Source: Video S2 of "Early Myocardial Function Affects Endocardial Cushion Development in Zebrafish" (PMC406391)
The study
The authors use zebrafish mutants and drugs to ask whether the working of the early heart muscle, or blood flow, matters for later steps in building the heart, in particular the endocardial cushions, tissue swellings that contribute to the valves.

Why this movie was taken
It compares live wild-type embryos with embryos homozygous for cardiofunk (cfk), a mutation found in a genetic screen, at 36 hours postfertilization (hpf). The embryos are shown one after another, not side by side, with labels in the picture: the first frame reads "wild type, 36 hpf" and the last "cfk, 36 hpf". According to the caption, two different cfk embryos are shown. The images look like ordinary transmitted light, with no fluorescent marker evident; the imaging method is not stated. 301 frames; frame interval, playback speed and scale are not given, and no clock is visible in the two frames supplied.

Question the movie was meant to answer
How do the shape and beating of the heart, and the movement of blood, compare between wild-type and cfk embryos at this stage?

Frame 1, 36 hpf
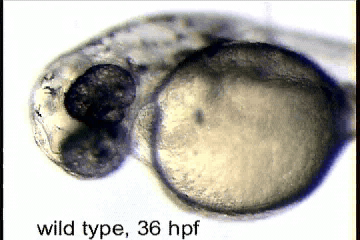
This living wild-type embryo drives its circulation with a heart that is still a simple two-layered tube. An outer sleeve of contracting myocardium surrounds a thin endocardium, with extracellular cardiac jelly between them. In zebrafish at this age, the tube is looping and its chambers are taking shape. A wave of contraction passes from atrium to ventricle through the atrioventricular canal, where the endocardial cushions will form later, and pushes blood toward the head and trunk. Blood returns across the yolk to the atrium. Muscle contraction and flow are therefore coupled, and the cardiofunk embryos will show how the mutation affects the pump before valves exist.

Here the heart occupies its normal place, wedged between the eyes and the front of the yolk, where a pale, curved contour probably marks part of its wall. The pericardial sac fits closely around it with no obvious swelling, so fluid does not seem to be accumulating, as it often does when embryonic circulation fails. Densely pigmented eyes and scattered melanophores on the head fit the stated 36 hpf. One still cannot show beating or flow, and neither individual chambers nor blood cells can be identified with confidence at this resolution.

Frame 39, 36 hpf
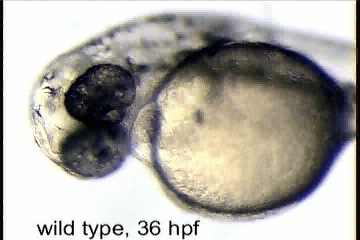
The wild-type myocardium is beating regularly: between the eyes and the yolk, the heart contracts fully twice and begins a third contraction, about 15 frames apart, while the head, eyes and yolk barely move. The movement therefore belongs to the heart and not to a body twitch. In each beat a darker core pulls inward and darkens, then expands and pales. In the latest view the core is just starting to draw in again, so its darkening marks the approach of contraction more than filling, although blood crowded into a smaller lumen would look similar.

In zebrafish at this age, pacemaker cells at the venous end start each beat. The depolarization spreads through electrically coupled cardiomyocytes, and the resulting rise in calcium lets myosin pull on actin in young sarcomeres. Such even spacing fits a working pacemaker. The beat is pumping: grains on the flank of the yolk, probably blood cells, travel ventrally from the body, and those on its lower front move forward and up toward the heart. The pericardial space has not enlarged.

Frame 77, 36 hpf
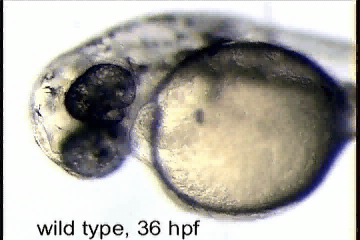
The wild-type heart keeps a steady rhythm, contracting three more times at about 15-frame spacing. Each time the core darkens as it draws in, then expands and pales, and the interval ends with it re-expanded after the latest contraction. The wall returns to the same positions and does not drift, as expected of cardiomyocytes that shorten and then recoil as calcium is cleared. Darkening comes with the compact phase and not with simple filling; wall thickening or blood packed into a smaller lumen could both cause it.

Fine grains over the yolk travel in a constant direction while a dark spot, probably a melanophore, stays put. Those on its dorsal flank stream ventrally, and those on the lower front move forward and up toward the heart. In zebrafish of this age, venous blood crosses this surface to reach the atrium, so these are almost certainly blood cells, although single cells are hard to follow. The pericardial sac remains snug, so the pump shows no sign of failure.

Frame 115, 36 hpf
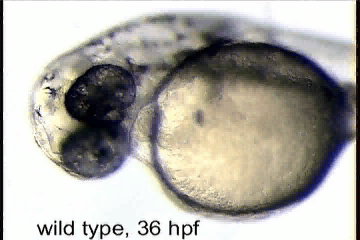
The wild-type circulation is in steady state. The heart contracts about twice more at the same spacing and is darkening toward a third contraction as the interval ends, with no lasting change in shape or position. Over the yolk, coarse grains keep flowing along the same path while the pigmented spot nearby stays fixed: down the flank from the body, then forward across the lower yolk and up toward the heart. A consistent direction held over many beats identifies them as moving blood cells and not compression noise.

At this age in zebrafish, the common cardinal veins spread blood in a wide, shallow sheet over the yolk, and primitive red cells travel through it to the atrium. That would explain a broad field of drifting grains instead of a narrow stream. The drift is slow compared with the heartbeat, only about one grain-width per few frames. The pericardial space remains small, so venous return and cardiac output are probably balanced.

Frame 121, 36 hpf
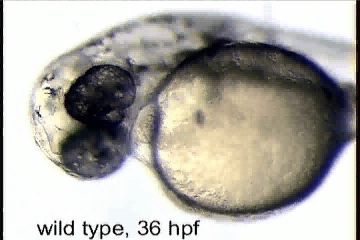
The wild-type heart completes one more contraction, and the parts of the beating heart separate. Within the gap between eyes and yolk, the darker, rounded core becomes compact, opening a pale rim beneath a thin outer arc that hardly moves, and then starts to spread back. As the core compacts, a paler region on its ventral side, toward the lower front of the yolk, bulges outward, as in earlier beats. The alternation suggests two compartments, probably atrium emptying as ventricle fills, although one looping tube changing shape could look similar.

The myocardium therefore shrinks inward from a nearly stationary boundary, so the curved contour I called heart wall may partly be pericardium. The pale rim could be pericardial fluid, cardiac jelly or the filling chamber. In embryonic vertebrate hearts, cardiac jelly helps a thin muscle layer close the lumen [PMC6463132]. Grains on the front and lower yolk still drift toward the heart, consistent with continuing venous return.

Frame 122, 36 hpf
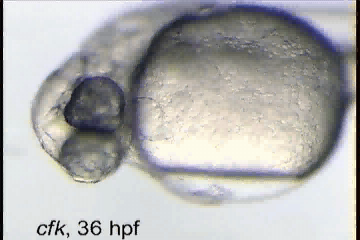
The movie now shows a different animal, a cardiofunk homozygote, so these differences are between embryos and did not develop during the interval. A large clear space separates its outer skin from the lower yolk, whose border is flattened where the wild-type yolk was round. Fluid has probably collected here, as it often does in zebrafish when a weak heart lets fluid balance fail, though the space could be pericardial, a yolk-sac swelling or both.

The compact chamber seen in wild type between eyes and yolk is missing. Instead, thin upper and lower contours overlie the front of the yolk just behind the eyes and probably outline a broad heart chamber. A small granular patch low in the clear space could be pooled blood cells. Grains also lie widely across the yolk; they might be stalled blood cells, but texture of the yolk surface in sharper focus could explain them. In other work cfk encodes an actin of the sarcomeric type that assembles poorly and is expressed in the myocardium [PMC406396], so impaired contraction is a plausible cause. One still cannot show beating or flow.

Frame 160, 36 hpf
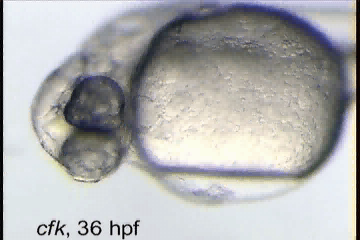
The cardiofunk heart is beating, regularly and plainly. On the front of the yolk, just behind the eyes, a broad, thin-walled chamber contracts three times at about 16-frame spacing, while the eyes, yolk margin and swollen space below stay put. Each beat is a wave: the rear part, over the yolk, darkens first and the darkening sweeps toward the head in about 6 frames. This is most likely the atrium, which receives blood here, and the direction fits a contraction starting at its venous end, as in the peristaltic hearts of young wild-type zebrafish [PMC3751826].

The mutant cardiomyocytes therefore start, conduct and repeat contractions in order, at a spacing close to the wild type's if the clips share a frame rate. A defect in force or in moving blood is likelier than one in rhythm, but the movie does not measure force.

Grains on the yolk flicker yet stay in place, without the drift toward the heart seen in wild type, so no circulation is visible there. The granular patch in the clear space does not pulse with the heart, favouring pooled blood cells over heart. The swelling does not grow.

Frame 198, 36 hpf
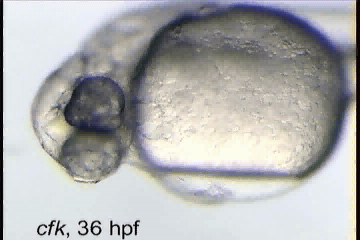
The cardiofunk heart is still beating, and two edges of the same chamber are now clear. On the front of the yolk, an upper and a lower arc bow outward together as the chamber fills, then are drawn in during about two further contractions, while the eyes and yolk border hold still. They are probably opposite walls of a broad, thin atrium. The lower wall moves in first, by up to about a third of the chamber's height at that place, and the upper wall follows about 3 frames later with a smaller shift. The wall therefore shortens visibly, although it does not gather into the compact core seen in wild type; a different heart position could contribute to that.

The darkening again sweeps from the yolk side toward the head, so the contraction still travels in order. The granular patch in the swollen space keeps its place, still favouring pooled blood cells. Grains on the yolk flicker without any consistent direction, so an orderly heartbeat here does not prove effective circulation. One possibility is that blood is pushed forward and slips back, which these views cannot test. The swelling is unchanged, as expected of fluid that accumulated before filming.

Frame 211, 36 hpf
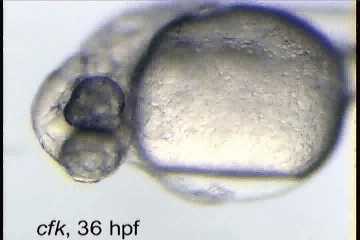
The cardiofunk heart goes through about one more beat, and its two walls move in sequence. On the front of the yolk, the upper and lower arcs are bowed out and clearest early in the interval, when the chamber is full. The lower wall then pulls inward and springs back out near the end, just as the upper arc begins to flatten and shorten. This order supports opposite walls of one broad chamber, probably the atrium, through which the contraction travels, and argues against a single wall sliding through focus.

The motion is confined to this small area, and no dark, compact core forms. The mutant myocardium is therefore still excited and still relaxes, and it shortens clearly; how much blood each beat moves cannot be read. Altered sarcomeric actin could limit how much force myosin produces, which the movie cannot test. Grains on the yolk keep their places, weakening the case that they are circulating cells. The granular patch and fluid-filled swelling are unchanged, so one beat does not visibly shift that material.

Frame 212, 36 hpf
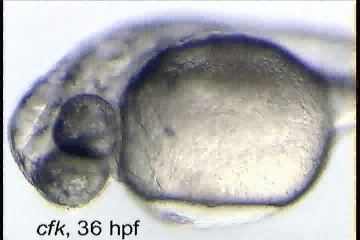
The movie has moved to a second cardiofunk embryo, so its different pose and outline reflect another animal and not growth or movement. The main defect recurs: clear fluid separates the outer skin from the lower yolk, whose border is again flattened. Finding this in both mutants but not in the wild type makes an accident of one embryo less likely, and fits a fluid imbalance that follows weak pumping. The head and pigmented eyes look similar in both mutants, so nothing suggests general collapse.

A streaky, granular patch again lies within the fluid, here nearer the head. Pooled blood cells remain the likeliest reading, although part of the heart is possible. Thin, curved lines cross the front of the yolk behind the eyes, where the first mutant's atrium probably moved; they may mark a stretched heart wall or folds in the yolk covering. No compact, dark chamber is evident, and one view cannot show whether this heart beats or moves blood.

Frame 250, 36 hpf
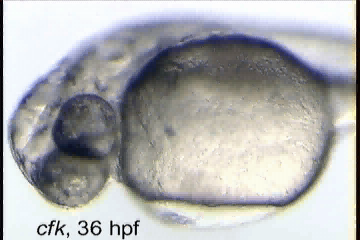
The second cardiofunk heart is beating too. On the front of the yolk, just behind the eyes, a faint darkening sweeps from the rear of a broad region toward the head in about 8 frames, and the wave repeats through about two and a half beats, some 14 frames apart. A thin dark contour also appears briefly at the lower front edge of the yolk once per beat, probably the chamber wall at its most drawn in. As in the first mutant, the wave runs from where blood should enter the atrium, so excitation and conduction seem intact. The chamber is again wide and low in contrast, with no dark, compact core. The fine lines behind it stay in place and are tugged slightly with each beat, so they are probably folds in the yolk covering or attachments next to the heart.

The streaky patch in the clear fluid holds its shape and position and does not pulse with the heart, as expected of stagnant blood cells. Grains over the yolk stay where they are, with none of the drift toward the heart seen in wild type. The swelling and flattened yolk border are unchanged, consistent with fluid that collected before filming.

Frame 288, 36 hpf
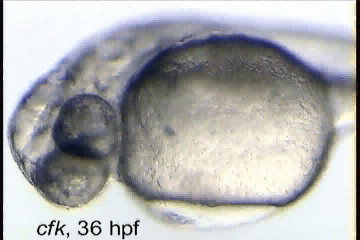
The second cardiofunk heart keeps its rhythm, with the darkening again sweeping from the rear of the broad chamber toward the head, every 14 frames or so. The spacing does not lengthen and the wave does not reverse, so the myocardium is neither arrested nor fibrillating; what it lacks is any visible effect on the blood. The fine lines on the front of the yolk return to the same place after each small tug.

The granular patch in the fluid stays beneath the front of the yolk and keeps its outline. If it is blood, as I suspect, the cells are pooled there and no flow is carrying them away, and grains elsewhere on the yolk do not travel. Yet the eyes and head look intact. In other work, zebrafish embryos survive several days without circulation [PMC7554775], probably because oxygen diffuses into such small bodies, so a failing pump can leave fluid and blood stranded without quickly killing other tissues.

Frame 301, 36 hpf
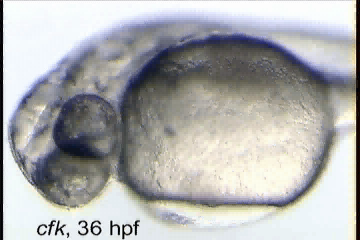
The second cardiofunk embryo ends the movie with its heart still beating: about one more wave passes along the broad chamber on the front of the yolk toward the head. The granular patch, probably pooled blood, stays in place beneath the yolk. The eyes and head hardly move, so there is no body twitch.

Across the three embryos, every heart beat regularly. The wild-type heart gathered into a compact core with each beat and blood cells drifted over the yolk toward it, whereas both mutants' hearts were broad, thin-outlined chambers whose contraction travelled in order but with no visible flow over the yolk. Both mutants carried fluid under the yolk. Faulty sarcomeric actin could cause this by limiting the force each cardiomyocyte generates, leaving less flow to rub against the endocardium. In other work on zebrafish, heartbeat and flow signal to the endocardial cells that form valves [PMC4894956], and cushions can still form when drugs abolish flow [PMC406396], so contraction itself may matter. This movie shows altered function at 36 hpf, but cannot separate those two influences.

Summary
The early zebrafish heart is a muscular tube in which coupled cardiomyocytes contract in sequence, drawing blood from the yolk and driving it to the body. All embryos are labelled 36 hpf. With no clock, frame spacing is the only timing.

In the opening section, the wild-type heart, between eyes and yolk, contracted about every 15 frames, a darker core becoming compact and then spreading. Grains, almost certainly blood cells, streamed down the yolk's flank and forward to the heart, and the pericardium stayed snug.

In the middle section, the first cfk embryo had fluid beneath a flattened yolk border. A broad, thin-walled chamber on the front of the yolk, probably atrium, contracted about every 16 frames. Its lower wall drew in first, then its upper wall, and a darkening swept toward the head. In the last section, the second cfk embryo had similar swelling and a fainter chamber with the same kind of wave about every 14 frames. Granular patches in both mutants' fluid, probably pooled blood, kept their places.

Other work identifies cfk as a sarcomeric-type actin expressed in the myocardium [PMC406396], so reduced contractile force is likely. These differences are between embryos; no embryo visibly developed during filming.

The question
The movie largely answers it. All three hearts beat regularly, at rates within about 10% of each other if the clips share a frame rate. Shape differs: the wild-type heart is compact and sits in a snug pericardium, whereas both mutant hearts are broad, faintly outlined and spread over the yolk. Their identity as atrium is my inference. The mutant wall still shortens visibly, by up to about a third of the chamber's height in one place in the first embryo, so the movie does not itself show that the beat is weak.

Blood movement differs most. Wild-type grains drift steadily toward the heart through every interval. In both mutants the grains and the patches stay in place, although blood flowing out of focus would be missed. No heart rate per minute, stroke volume or force can be derived. Cushions are not visible.

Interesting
First, both mutant hearts pass an orderly wave from the yolk side toward the head, yet no blood travels over the yolk. Blood may slip back after each beat, too little may be ejected, or few cells may be in circulation. In wild-type zebrafish at 20-30 hpf some backflow follows each ventricular contraction [PMC3751826], and the companion movie's caption reports complete regurgitation in cfk at 72 hpf. Confidence in the wave is high, in backflow low. High-speed imaging of labelled red cells inside the chambers would decide.

Second, both mutants have a flat lower yolk border facing clear fluid. Fluid pressure may deform the yolk, perhaps because venous return or osmotic balance fails. I am confident of the shape, but not of its cause or of which cavity is swollen. Injected fluorescent dextran and optical sectioning would identify the compartment; a cardiac-specific rescue would test whether the heart causes it.

Third, the mutant eyes look paler than wild type, and the dark head melanophores are less evident. The mutants could be slightly younger developmentally, or pigment less. Confidence is low to moderate, because lighting and focus differ. Compare siblings staged by somite number or head angle under fixed illumination.

